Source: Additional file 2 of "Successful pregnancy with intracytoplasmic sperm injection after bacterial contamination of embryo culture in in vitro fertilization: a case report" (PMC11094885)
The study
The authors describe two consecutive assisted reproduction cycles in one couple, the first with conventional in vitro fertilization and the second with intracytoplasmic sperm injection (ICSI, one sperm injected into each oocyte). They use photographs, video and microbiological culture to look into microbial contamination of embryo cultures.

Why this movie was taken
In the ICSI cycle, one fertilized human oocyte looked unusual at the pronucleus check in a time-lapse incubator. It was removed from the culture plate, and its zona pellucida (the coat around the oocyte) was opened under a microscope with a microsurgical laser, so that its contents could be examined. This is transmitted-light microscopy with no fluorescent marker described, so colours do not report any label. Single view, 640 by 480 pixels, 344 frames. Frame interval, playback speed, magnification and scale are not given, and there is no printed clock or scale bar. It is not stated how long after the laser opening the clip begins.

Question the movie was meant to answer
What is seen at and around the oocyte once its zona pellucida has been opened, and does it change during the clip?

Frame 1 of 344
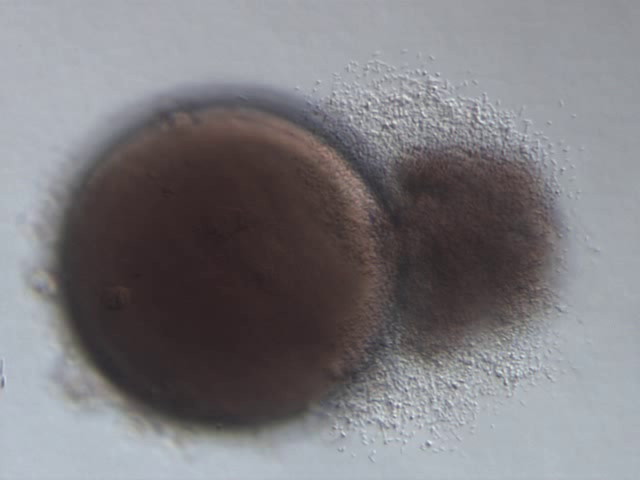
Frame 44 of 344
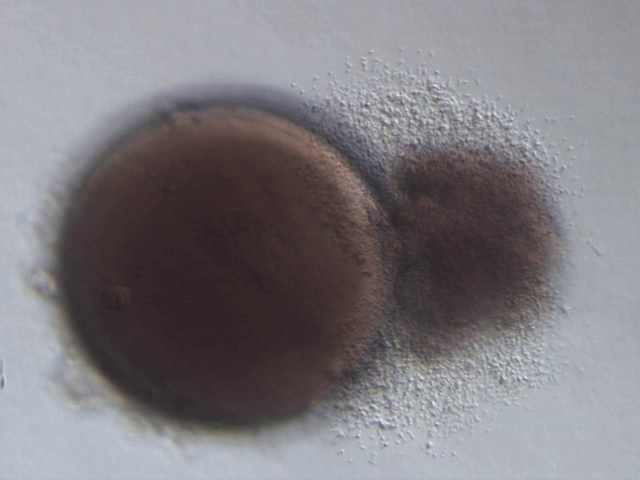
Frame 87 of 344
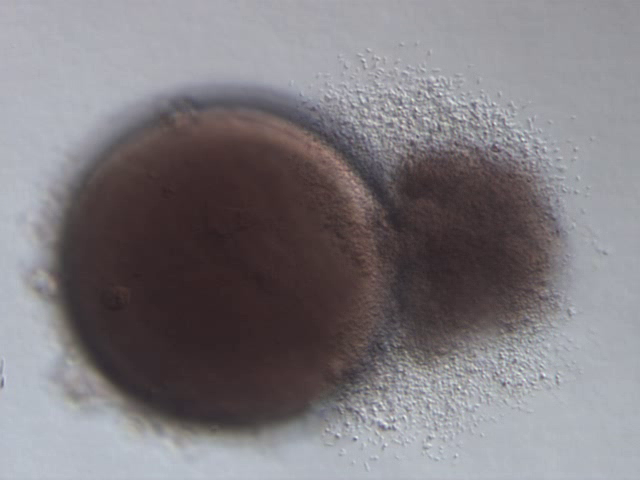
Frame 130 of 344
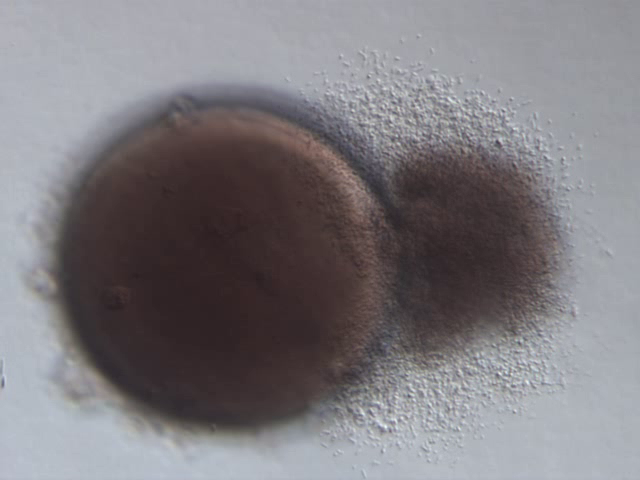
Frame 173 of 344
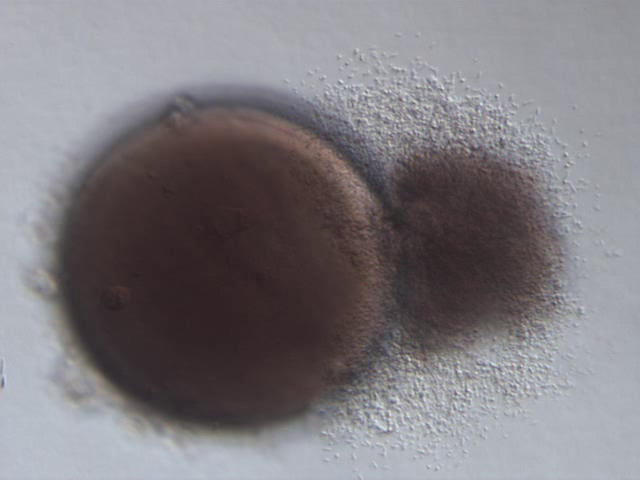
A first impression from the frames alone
A swimming minority among a crowd that moves passively. Seen in the denser frame series described in the notes: one rod circles and enters the fringe, others leave on different sides, and one arrives from outside, while nearly all grains move only with their neighbours. The coarse contact sheets cannot confirm these tracks alone. Established: self-propelled rods with circular paths near a surface fit flagellated bacteria. Inference: the majority may be starved, oxygen-limited, matrix-bound, dead or non-flagellated, or a second species. Escape from several sides suggests that motile cells are scattered through the population.

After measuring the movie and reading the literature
A few swimming bacteria among many that jiggle
In one clip of an opened, infected human egg, two to four bacteria swam along smooth or curving paths, while the bacteria that could be tracked at the edge of the released cloud mostly jiggled and drifted slowly outward.

Limits first: this is one clip of one oocyte, with two to four swimming individuals. Viability, flagella, matrix, species of single cells and the inside of the opaque plug could not be tested, and neither scale nor timing is given.

The laser-opened oocyte sits beside a dark plug of released bacteria with a fringe of short rods. The first reader saw a few rods swimming while the rest moved passively. The swimmers are real; the count and the account of the crowd need correcting.

Difference projections show thin continuous tracks in clear medium. One rod loops at frames 1-45 and enters the fringe; another runs along the zona's edge; one leaves at the top, one on the right, and one arrives from above. A filter tuned to steady motion scores four of these five segments at 2.2-4.7, against about 1.5 in shuffled frames. The right-hand exit rests on visual and residual images.

The cell that enters and the one that leaves at the top are very probably the same. Across the gap inside the fringe, the best path scores 1.92; shuffled frames reach 1.34 and other endpoints 1.18 (visible). It moves at 2.67 px/frame and turns 445 degrees clockwise. So five segments come from two to four cells, and arrivals are at least as common as departures. Escape of motile cells from all sides is unsupported.

Trackable fringe grains do not move only with their neighbours. Their displacement grows as in diffusion, neighbour correlation is only about 0.2, and a slow outward drift is added. Static debris moves far less. This argues against a binding matrix at the fringe, but cannot separate dead, starved and flagella-free cells.

How rare are swimmers? Over frames 1-160, a persistence test finds the looping cell in four chains, with none in shuffled frames, and recovers 18 of 24 planted swimmers. Against a clean split, it also finds three short, slow runs that I could not verify. A majority of fast swimmers is unlikely; some slow swimmers are possible.

The best explanation is ordinary: E. coli, dominant on culture, with a few flagellated cells. Clockwise circling near a solid surface is known, though the viewing side here is not.

The paper describes only a mass emerging and says nothing about bacterial motility. Motile subsets released from bladder-cell communities are known, as are mixed flagellar states in dense E. coli. What remains new is the human oocyte setting, and even the swimmers' origin inside it is inferred.

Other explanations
1. Flow, drift or compression noise makes the tracks: about 3%. Against: neighbours stay put, directions differ, one path turns 445 degrees, shuffled nulls are lower. Compression does leave faint wakes behind swimmers.
2. Many fringe cells swim weakly, so there is no distinct minority: about 17%. For: 3 short unverified chains; slow tumbling can look diffusive. Against: MSD exponent near 1, and only A gave long fast tracks in the census although 18/24 planted were found.
3. Fringe majority bound in matrix: about 8%. Against: isolated grains diffuse and motion is weakly shared. Untested in the opaque mass.
4. Swimmers are a second species: about 5%. Cutibacterium acnes, the other culture isolate, is non-motile (established knowledge).
These compete with the swimmer account. A separate question is origin: swimmers may have been in the examination drop before opening (perhaps 20%). A and B are outside at frame 1, E comes from outside, and the release itself is not filmed; but the authors saw no contamination of the culture medium.
Escape from several sides as evidence that motile cells are scattered through the mass is not supported: C is probably A re-emerging, and D's origin is unseen.

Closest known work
Nearest: PMC11495030 (opened at passages): uropathogenic E. coli grow as dense intracellular communities in bladder cells, which rupture and release subpopulations of filamentous or motile cells. Same: intracellular growth and a motile subset at release. Differs: host cell, laser opening, no filaments noted here. What is left as new is only the setting, a human fertilized oocyte, in 2-4 cells.
PMC5050211 (opened at passages): E. coli static biofilms at 30 C split into curli-high aggregates and flagella-expressing cells outside. Same: mixed state in a dense population. Differs: reporter strain, no host.
PMC4438609 (opened at passages): E. coli circles clockwise near a solid boundary and the other way at a liquid-air interface. Same: A's loop. Differs: simulation with cited experiments.
PMC11622401 (opened): Massilia timonae in one embryo well after ICSI, time-lapse incubator. Same: clinical setting. Differs: no motility analysis in the text.
PMC5259725 (search abstract only): flagellar abundance depends on growth rate.
PMC9069135 (search abstract only): mixed motile and immobilized or Brownian Bacillus at high temperature.

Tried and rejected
- Frame-to-frame grain linking as a search for fringe runs: 0/20 planted swimmers recovered, so its null is void.
- Velocity filter with a weak template: 0/24 planted; replaced with the swimmer's own image.
- Census at the 2.2 cut: only 9/24 planted recovered; replaced by the persistence test at 1.7, with 18/24 recovered and 0 shuffled chains. It covers frames 1-160 and x>320 only.
- Simple local trackers lost C, D and E among fringe grains.
- Scattered single-time hits around frames 157-190 and 290-295, close to focus changes: not counted.
- Global drift: registration shifts reach 4 px vertically and 0.2 px horizontally, and were removed.
- A and C as two cells: disfavoured by the gap-path test.

